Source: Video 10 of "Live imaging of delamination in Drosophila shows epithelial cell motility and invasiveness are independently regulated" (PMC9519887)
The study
The authors film egg chambers dissected from Drosophila ovaries and kept in culture medium, to ask which cell properties are needed for border cells to leave the follicle-cell layer (delamination). Border cells are normally specified at the anterior end by JAK/STAT signalling, which switches on the transcription factor Slbo.

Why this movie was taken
It is a reconstruction experiment. slbo-gal4 drives a dominant-negative receptor (Dome lacking its cytoplasmic domain) to inhibit JAK/STAT, together with Slbo itself and 10×GFP. Top panel: merge, with GFP-expressing cells in green and, in magenta, presumably the dye FM4-64 in the medium (colours are not stated). Bottom panel: the GFP channel alone, in grey. Nuclei appear as areas without GFP. Anterior is left. Confocal, 63× objective, sections 2.5 µm apart, every 2 min; the printed clock runs from 0 to 120 min. Whether frames are projections or single sections, and the scale, are not stated for this file.

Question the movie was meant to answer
With JAK/STAT inhibited and Slbo supplied, how do the GFP-positive cells behave over two hours in shape, protrusions, movement and position?

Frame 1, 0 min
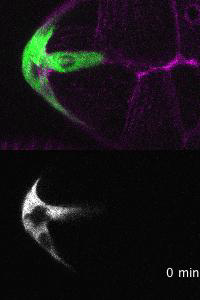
A Drosophila egg chamber is a cyst of large germline nurse cells, with the oocyte at its posterior, wrapped in a follicle-cell epithelium. Normally, two polar cells at the anterior tip secrete the JAK/STAT ligand Unpaired. Neighbouring follicle cells respond by switching on Slbo, becoming border cells, leaving the layer as a cluster around the polar cells and squeezing between nurse cells toward the oocyte. Here the truncated Dome receptor should blunt that signal while Gal4 restores Slbo directly, so the experiment asks how much of border-cell behaviour Slbo can support when the rest of the STAT response is weakened.

At the start, the GFP-positive cells still cap the anterior tip as a curved layer, with thin arms tapering along the nurse cells. Yet one cell already sends a thick process posteriorly, its end meeting the faint membrane line between nurse cells. In the merge a GFP-free nucleus lies within this process, so the cell body has entered it, while its base remains continuous with the cap. Invasion has therefore begun without detachment. The GFP-poor, membrane-rich patch at the base may include polar cells. The two panels differ in outline, probably because they show different optical sections, so I will compare each only with itself.

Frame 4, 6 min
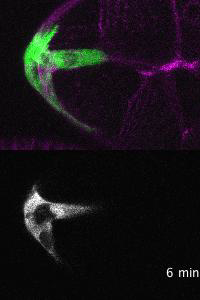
The invading cell keeps its foothold between the nurse cells but makes no clear net advance in these six minutes. Its tip lies slightly farther posterior, but the cap and the nurse-cell junctions ahead have shifted the same way by a similar amount, so the whole chamber has probably drifted. The process still tapers into the membrane line between nurse cells. A process this stable is probably held by adhesion to the nurse-cell surfaces, with E-cadherin the likely candidate from other border-cell work, while its base remains tied to the cap.

The GFP-filled outline extends farther along the process in the GFP panel as the side arms shorten there, yet the lower arm becomes clearer in the merge. A small focus shift explains this better than growth and retraction. At the base, GFP-positive cytoplasm persistently surrounds a GFP-free area larger than the neighbouring nucleus-like gap, making enclosed polar cells more plausible, though a nucleus remains possible.

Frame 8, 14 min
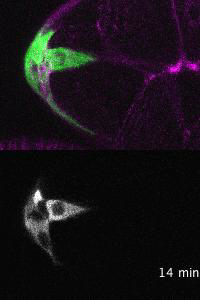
The invading cell draws back as a whole rather than advancing: in the merge its tip retreats by about one nuclear diameter, mostly between 10 and 12 min, and its nucleus shifts anteriorly by more than half a diameter. The cap holds its place, so chamber drift cannot explain this. The process thickens around the body and tapers ahead of it, changing from a blunt finger to a wedge. Probably grip on the nurse cells has slipped and actomyosin contraction is outpacing protrusion, which would weaken my suggestion that adhesion holds the process stable. A focus shift may contribute, because nearby nurse-cell membranes change too and a round nucleus comes into view in the GFP panel, whose tip shortens only a little.

That nucleus, ringed by GFP-positive cytoplasm, now lies near the base, so the body is still within the process but less deep than before. The GFP bridge along its upper side fades, revealing the invading cell's rear boundary against the GFP-poor patch. It still touches the patch and the GFP-positive cells below, so it has not detached; if the patch is polar cells, they may be helping to tether it.

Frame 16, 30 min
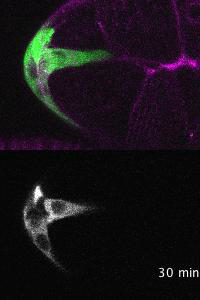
The invading cell appears to reverse its earlier shortening and push a longer, more slender protrusion between the nurse cells. In the merge its tip creeps forward until about 26 min, then jumps by 28 min, gaining about one nuclear diameter over the interval and closing on nurse-cell junctions that barely move. The GFP panel hardly lengthens, adding only a faint longer tip at 30 min, so the gain rests mainly on the merge; nurse-cell membranes sharpen there, and a focus change may exaggerate it. If the extension is real, the retraction at 14 min was part of a protrusion cycle, not a failed invasion.

The nucleus stays near the base, so the front is stretching ahead while the cell body lags. Rac-driven actin assembly probably powers this, with E-cadherin giving grip on nurse cells, as in normal border cells. At the rear, the cell still joins the GFP-positive cells through a broad, drawn-out corner, suggesting that attachment there resists forward pull. The GFP-poor patch briefly looks divided in two at about 20 to 22 min, as paired polar cells might, but the partition blurs again. The lower arm shortens in one panel but lengthens in the other, so its change is probably optical.

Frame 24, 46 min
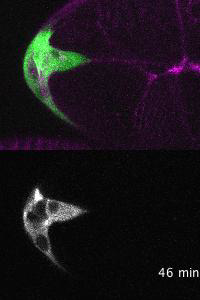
The invading cell has lost the ground it gained: in the merge its protrusion peaks at about 32 min, eases back until 38 min, then shortens steadily into a stout wedge, more than two nuclear diameters below its peak. The anterior cap and the nurse-cell junctions ahead barely move. The GFP panel peaks later, at 36 to 38 min, and then shortens less, by roughly half a nuclear diameter, so this is probably a real retraction that focus exaggerates in the merge. The front broadens as it shortens, suggesting that cytoplasm is drawn back by cortical actomyosin once protrusion or grip on the nurse cells weakens. Nurse-cell membranes meet in a line directly ahead of the tip, probably having closed over the vacated space.

The nucleus also shifts rearward, leaving only a thin rim of GFP behind it, while the rear corner stays joined to the other GFP-positive cells. Slbo-supplied cells can therefore protrude repeatedly here without yet converting extension into detachment. The GFP-poor area at the base again resolves into two compartments, consistent with paired polar cells, although neighbouring nuclei remain possible.

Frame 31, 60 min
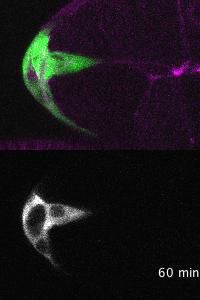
The invading cell may have begun a third push between the nurse cells, though a modest one. Its protrusion stays stout until about 52 min, then sharpens into a point more than half a nuclear diameter longer in the merge, while the cap and the nurse-cell junctions ahead barely move. The GFP panel's tip does not clearly lengthen, so focus could account for part of the gain. Renewed actin assembly at the front would explain it, again favouring a protrusion cycle over permanent collapse. The nucleus shifts slightly forward, so the cell body may be following a little, although nuclear rolling or focus could produce the same shift.

Behind and below the nucleus a GFP-positive wedge appears that is about twice as bright as the invading cell, so it is probably a differently expressing neighbour pressed against its rear rather than the invading cell's own cytoplasm. No gap opens there, so the cell has still not detached. The two GFP-poor compartments merge into one large oval by about 52 min, so the partition I took as a sign of paired polar cells was not persistent. The oval's size, several times that of the nucleus, still suggests enclosed, unlabelled cells. The lower arm again lengthens only in the merge, so I do not count it as growth.

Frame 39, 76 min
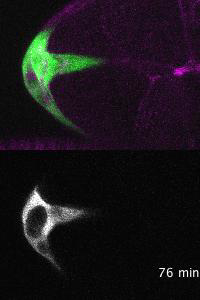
The invading cell holds its position between the nurse cells and then gains a little ground. Through about 72 min its tip only wavers. At 74 min the merge shows a finer point, about half a nuclear diameter longer, and most of that gain remains at 76 min, while the cap and nurse-cell junctions stay put. The GFP panel shows no lasting advance, only a faint tip, and a small narrowing of the process there stays within its earlier fluctuation. I therefore read this as slow, slight protrusion at the front, with a focus shift as the main alternative.

The nucleus fades in and out of the section but reappears in the same place, against the GFP-poor oval, which weakens my suggestion that the cell body was following the front. The brighter wedge persists at the base, still about twice as bright as the invading cell, which favours a lasting neighbour over a passing flicker. The two remain in contact, with no neck or gap forming. Probably front-end pulling still cannot overcome rear attachment. The oval remains undivided, so its identity is still unsettled.

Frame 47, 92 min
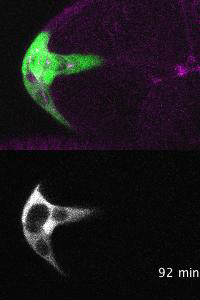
The invading cell stays wedged between the nurse cells and keeps a long front, though it ends with little net advance. In the merge its fine point lengthens slightly until about 82 to 84 min, then becomes blunter, ending close to where it began. The GFP panel instead gains about half a nuclear diameter at the tip and keeps it, so the front probably lengthens a little in one plane while easing back in another. The nurse-cell junctions barely move. Protrusion and contraction therefore seem nearly balanced over this interval.

The nucleus is sharper by 92 min but still sits against the GFP-poor oval, so the cell body has not moved in. The brighter wedge still lies beside the dimmer invading cell, which strengthens the reading of two cells in tight contact. No gap opens there, so rear attachment remains the likely brake.

Bright dye puncta near the nucleus could be endocytic vesicles if this is FM4-64. The lower arm shortens steadily in the merge but not in the GFP panel, so retraction is unproven.

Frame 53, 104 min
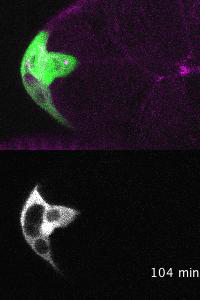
The invading cell is pulling back strongly from between the nurse cells, so the near-balance I proposed between protrusion and contraction has tipped toward retraction. Its front holds until about 94 min, then shortens steadily in both panels, fastest between 96 and 100 min. In the merge the tip withdraws by nearly two nuclear diameters, leaving a stubby wedge; in the GFP panel it withdraws by about one. The cap holds still and the nurse-cell junctions ahead do not follow the tip back, so this is not drift; agreement between the panels makes focus alone unlikely. The remaining body becomes brighter with GFP, as expected if cytoplasm is drawn back into a thicker cell, though a shift in section could add to this.

The cell body gives ground too: its nucleus shifts anteriorly by almost half a diameter while the GFP-poor oval narrows by about a sixth, as though the returning cell were pressing on it, though tilt or focus could contribute. Probably grip on the nurse cells failed and cortical actomyosin, with tension from the rear attachment, drew the front in. The base remains joined to its GFP-positive neighbours: invasion is reversing, without detachment.

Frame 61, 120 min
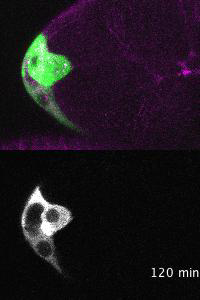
The invading cell ends the film rounded up against the cap rather than inserted between the nurse cells. The retraction reported at 104 min largely stalls. The tip wavers near its new position until about 118 min, then draws in a little more by 120 min in both panels, while the cap and nurse-cell junctions hardly move. As the front blunts, the body bulges around a rounder nucleus that stays put, as expected if cortical tension now dominates over protrusion, though a shift in section could help.

The cell's boundary with the brighter neighbour is now clear, supporting two cells in tight contact. They remain pressed together and against the GFP-poor oval, whose lower part fills with faint signal, so its occupants stay unidentified. The lower arm lengthens clearly only in the merge.

Over two hours, these cells protrude and retract repeatedly without detaching. In the study's STAT-inhibited chamber without added Slbo, the cells stay a thin cap for an hour and send out no such process, so Slbo probably drives the protrusion seen here. It did not secure release, perhaps because STAT-dependent changes in adhesion, polarity or contractility are missing; one chamber per condition cannot settle this.

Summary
In a normal egg chamber, polar-cell Unpaired activates JAK/STAT in neighbouring follicle cells (PMC4938652). These switch on Slbo, protrude between nurse cells and leave the epithelium as a cluster around the polar cells. Here STAT signalling should be weakened while Slbo is supplied directly.

At 0 min one GFP-positive cell already lies between the nurse cells, its base joined to the anterior cap. By 14 min its tip and nucleus both draw back. The front extends again to a peak near 32 min in the merge (36 to 38 min in the GFP panel) and retracts into a wedge by 46 min. From about 52 to 82 min it slowly regains about one and a half nuclear diameters in the merge, then stays long until about 94 min. It withdraws by nearly two nuclear diameters by 104 min and ends rounded against the cap at 120 min. The nurse-cell junctions do not follow these later changes. Some extensions are much weaker in the GFP panel, so focus affects their size; the final retraction is clear in both. Actin-driven protrusion with adhesion to nurse cells, opposed by actomyosin contraction and rear attachment, probably explains the cycle, but none of these was imaged.

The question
With STAT inhibited and Slbo supplied, one GFP-positive cell protrudes posteriorly and repeatedly, changing between finger, wedge and rounded body, while its neighbours remain as a cap. It makes no lasting advance and never visibly detaches. Its tip at 92 min lies near its 0 min position, although its nucleus lies less deep, and by 120 min it has withdrawn.

The movie answers clearly for this chamber's visible behaviour (0, 14, 32, 46, 92, 104 and 120 min). The study's other movies help with what Slbo adds: STAT-inhibited cells without Slbo stay a thin cap for an hour, and STAT-inhibited cells given E-cadherin hold a longer, thinner process for two hours, also without leaving. The wild-type front also shortens and re-extends before the cluster leaves, so cycling alone is not the defect; failure to release is. Limits remain: one chamber, STAT activity not measured, a protrusion that predates filming, possible later release and possible out-of-focus contacts.

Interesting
First, the invading cell advances without the GFP-poor oval at its base, whereas normal border cells carry the nonmotile polar cells with them (PMC4938652), and the wild-type movie shows a GFP-poor centre travelling inside the cluster. The oval, about four times the area of the nucleus, may hold polar cells that anchor the cell; I am moderately sure it contains unlabelled cells, less sure of their identity. Fasciclin III staining and laser-cutting the contact would test this.

Second, the nucleus lies deepest at the start, moves back with the first and final retractions, and stays near the base during later extensions. Failure to bring the body forward may limit invasion, or the nucleus may simply follow a body held at the rear. Border cells depleted of Misshapen also make prominent protrusions but remain attached, with disorganised actomyosin (PMC6718686), so weak contraction at the rear is an alternative to strong adhesion. I am fairly sure of the lag, unsure of cause. Nuclear and myosin markers, with myosin perturbation, could separate these.

Third, the wedge touching the invading cell is about twice as bright in GFP from 60 min onward, and only the dimmer cell invades in view. Driver dose, and so Slbo or Dome inhibition, may vary; depth could contribute. Full stacks followed by Slbo and STAT-reporter measurements in the same cells would test whether dose predicts invasion.

